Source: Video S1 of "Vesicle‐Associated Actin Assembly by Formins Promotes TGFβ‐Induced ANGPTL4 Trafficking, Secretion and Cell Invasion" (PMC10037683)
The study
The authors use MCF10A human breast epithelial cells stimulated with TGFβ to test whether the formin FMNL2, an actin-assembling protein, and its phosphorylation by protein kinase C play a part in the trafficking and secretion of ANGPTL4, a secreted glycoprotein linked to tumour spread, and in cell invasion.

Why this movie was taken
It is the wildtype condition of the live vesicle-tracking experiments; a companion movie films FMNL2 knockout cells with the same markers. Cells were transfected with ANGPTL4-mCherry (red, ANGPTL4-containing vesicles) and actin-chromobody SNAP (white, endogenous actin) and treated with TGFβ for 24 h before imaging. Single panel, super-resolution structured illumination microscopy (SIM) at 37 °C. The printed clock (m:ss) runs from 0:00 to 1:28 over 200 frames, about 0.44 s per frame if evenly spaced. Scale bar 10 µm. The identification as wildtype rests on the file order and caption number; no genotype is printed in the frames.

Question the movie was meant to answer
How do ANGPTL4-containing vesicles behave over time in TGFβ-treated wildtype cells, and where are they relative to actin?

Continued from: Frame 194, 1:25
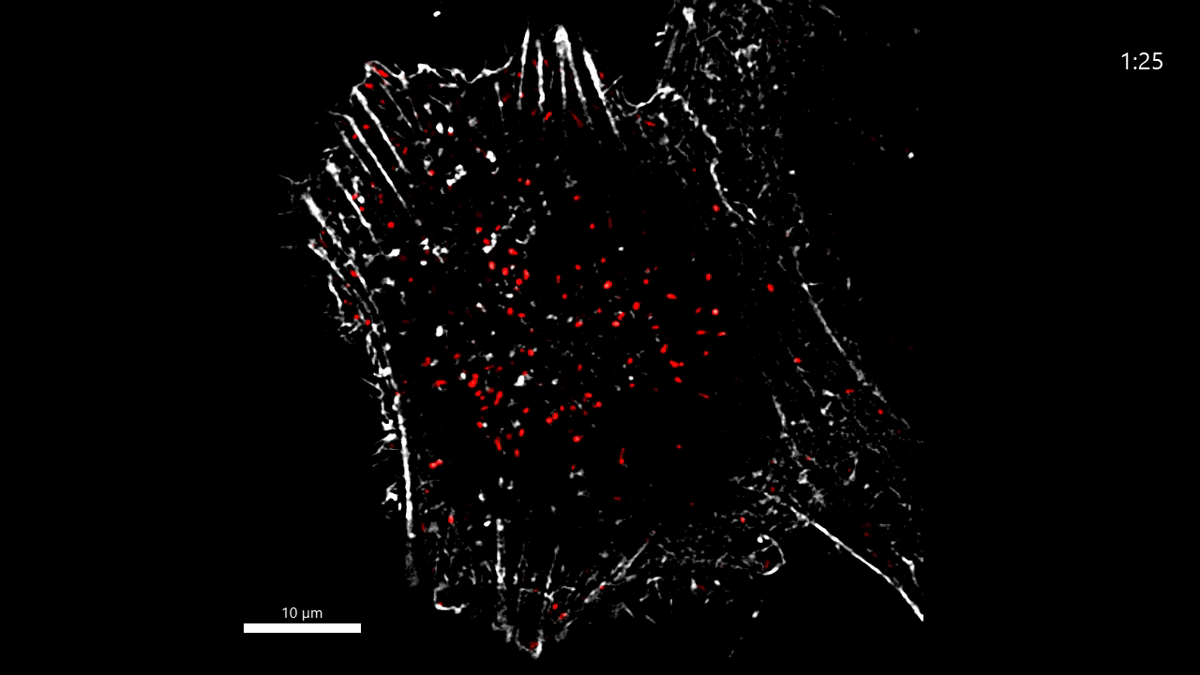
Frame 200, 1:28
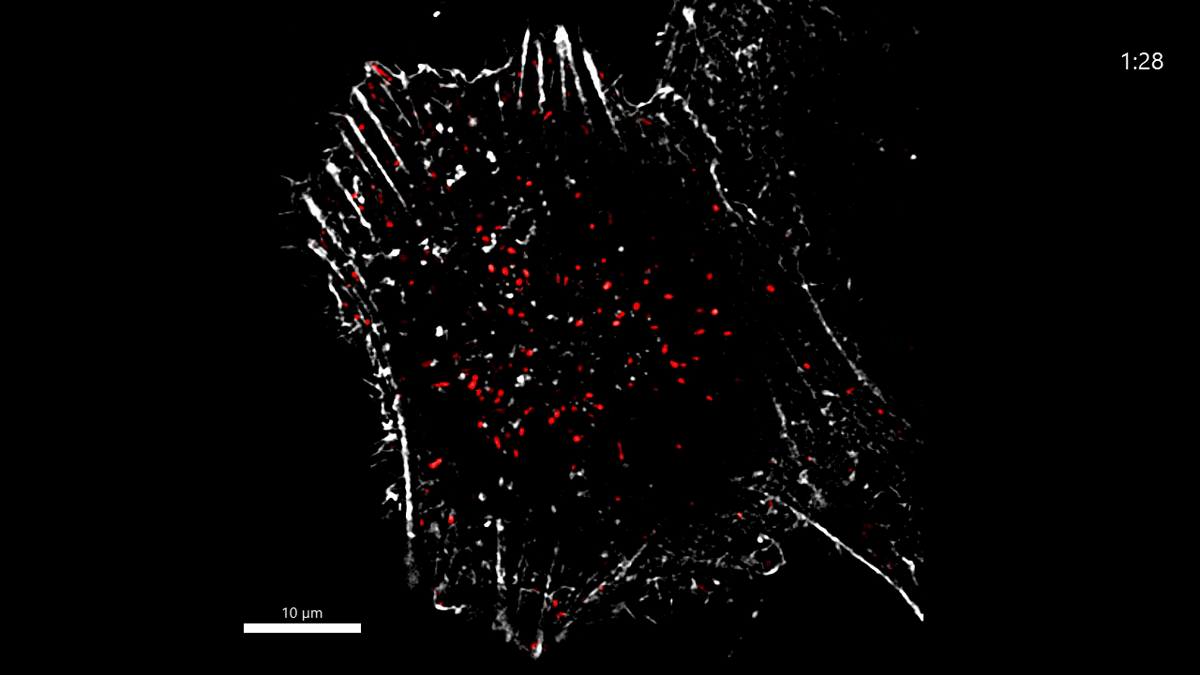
The cell ends the movie with its cargo mostly paused and a few ANGPTL4 carriers still making short moves. Outside the lateral side of the cloud, one carrier shifts about 0.6 µm outward while a neighbour moves nearly 1 µm the other way, toward the cloud (about 0.3 µm/s); another shifts roughly 1 µm onto an actin bundle near the spiny corner. A faint carrier near the inner ends of the upper bundles moves a similar distance inward, so traffic stays two-way. The carrier that reached the lower mesh now barely moves, so its run has ended in a pause. ANGPTL4 also remains at the lower tip's apex.

Over 88 s, this cell keeps a large, mostly slow pool and releases carriers in brief runs, probably on unlabelled microtubules, with reversible stops near actin. The bundles persist without visible tails. That does not exclude FMNL2-built actin, because in the companion close-up of cells re-expressing FMNL2 the actin at an ANGPTL4 vesicle is a compact patch lasting many seconds, not a tail. The chromobody signal has faded by more than 40%, so weak patches on carriers would now be missed. Secretion itself remains unproven, and any role for FMNL2 needs the knockout comparison.

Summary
This TGFβ-treated cell keeps a large store of packaged ANGPTL4 and moves it a few carriers at a time. About two thirds of tracked carriers move less than 0.3 µm in 10 s and only about 7% move more than 1 µm, with little change through the movie. Runs go both ways. Carriers leave resting places, one of them a stationary actin punctum, in the first 10 s; some move inward at 0:30 to 0:41; and one travels about 4.5 µm outward to the upper actin bundles at 0:43 to 0:49. One of the pair resting there goes back nearly 5 µm from 1:18. Another carrier crosses about 8 µm from the cloud at 1:14 to 1:25, at up to 1.6 µm/s in sparse cytoplasm and about 0.4 µm/s once inside the actin mesh. Speeds of 0.2 to 1.6 µm/s, with stops and reversals, fit interrupted motor transport, probably on unlabelled microtubules. Stops near the edge are often temporary: the apex of the lower tip loses its ANGPTL4 at about 0:19, 0:50 and 1:11 and regains it each time, which suggests shuttling. The thick actin bundles persist, while interior actin clusters and fine edge spikes change. The cell shape barely alters, so cargo traffic is much faster than any remodelling of the outline.

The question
The movie answers the question partly. ANGPTL4 carriers mix long pauses with brief two-way runs. They lie closer to actin than chance predicts: at the start about three in ten central carriers have actin signal on them (one in twenty expected), and others abut a punctum. The count falls to about 13% by 0:22, partly because the chromobody fades, so later loss cannot be read as detachment. A minority of carriers lie along or between peripheral bundles, with signal at the corner of the spiny edge throughout. Nearness does not prove attachment, and no actin tail was seen; in the companion close-up, actin at an FMNL2-positive vesicle forms a compact patch instead. In the single knockout cell filmed, about 4% of carriers move more than 1 µm in 10 s, against 7% here, which fits impaired trafficking but compares only one cell of each. Actin also overlaps carriers there above chance (about 12 to 17% against 5%), so overlap alone does not report FMNL2. Single-plane imaging cannot separate fusion from loss of focus, so secretion is not shown.

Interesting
1. Actin forms a ring about 1.5 µm wide among the carriers (clearest at 0:15 to 0:25) and an open crescent by 0:41, without ANGPTL4 filling them. They could coat macropinosomes or other organelles, or be chance arrangements of clusters. I am fairly sure of the ring and unsure of its identity. Test with fluorescent dextran, endosomal markers and fast z-stacks.

2. Neighbouring carriers at the cloud's lower lateral side elongate together at 1:14 to 1:18, in different directions; about four are elongated at once, against one or two on average, with a smaller peak at 0:35. This could reflect a local burst of motor activity or tubulation, though coincidence is possible. Confidence is low to moderate. Test with microtubule co-imaging, faster exposures, nocodazole, and statistics on run timing across cells.

3. The cell shows fewer fine spikes on its spiny edge over time, while thick bundles remain. The whole actin signal fades by over 40%, which alone would push thin actin below detection, yet about a quarter of the edge actin area is still lost after scaling for the fading. Filopodia may be retracting, but confidence is low. Test with a membrane marker, bleaching controls and lower light dose.

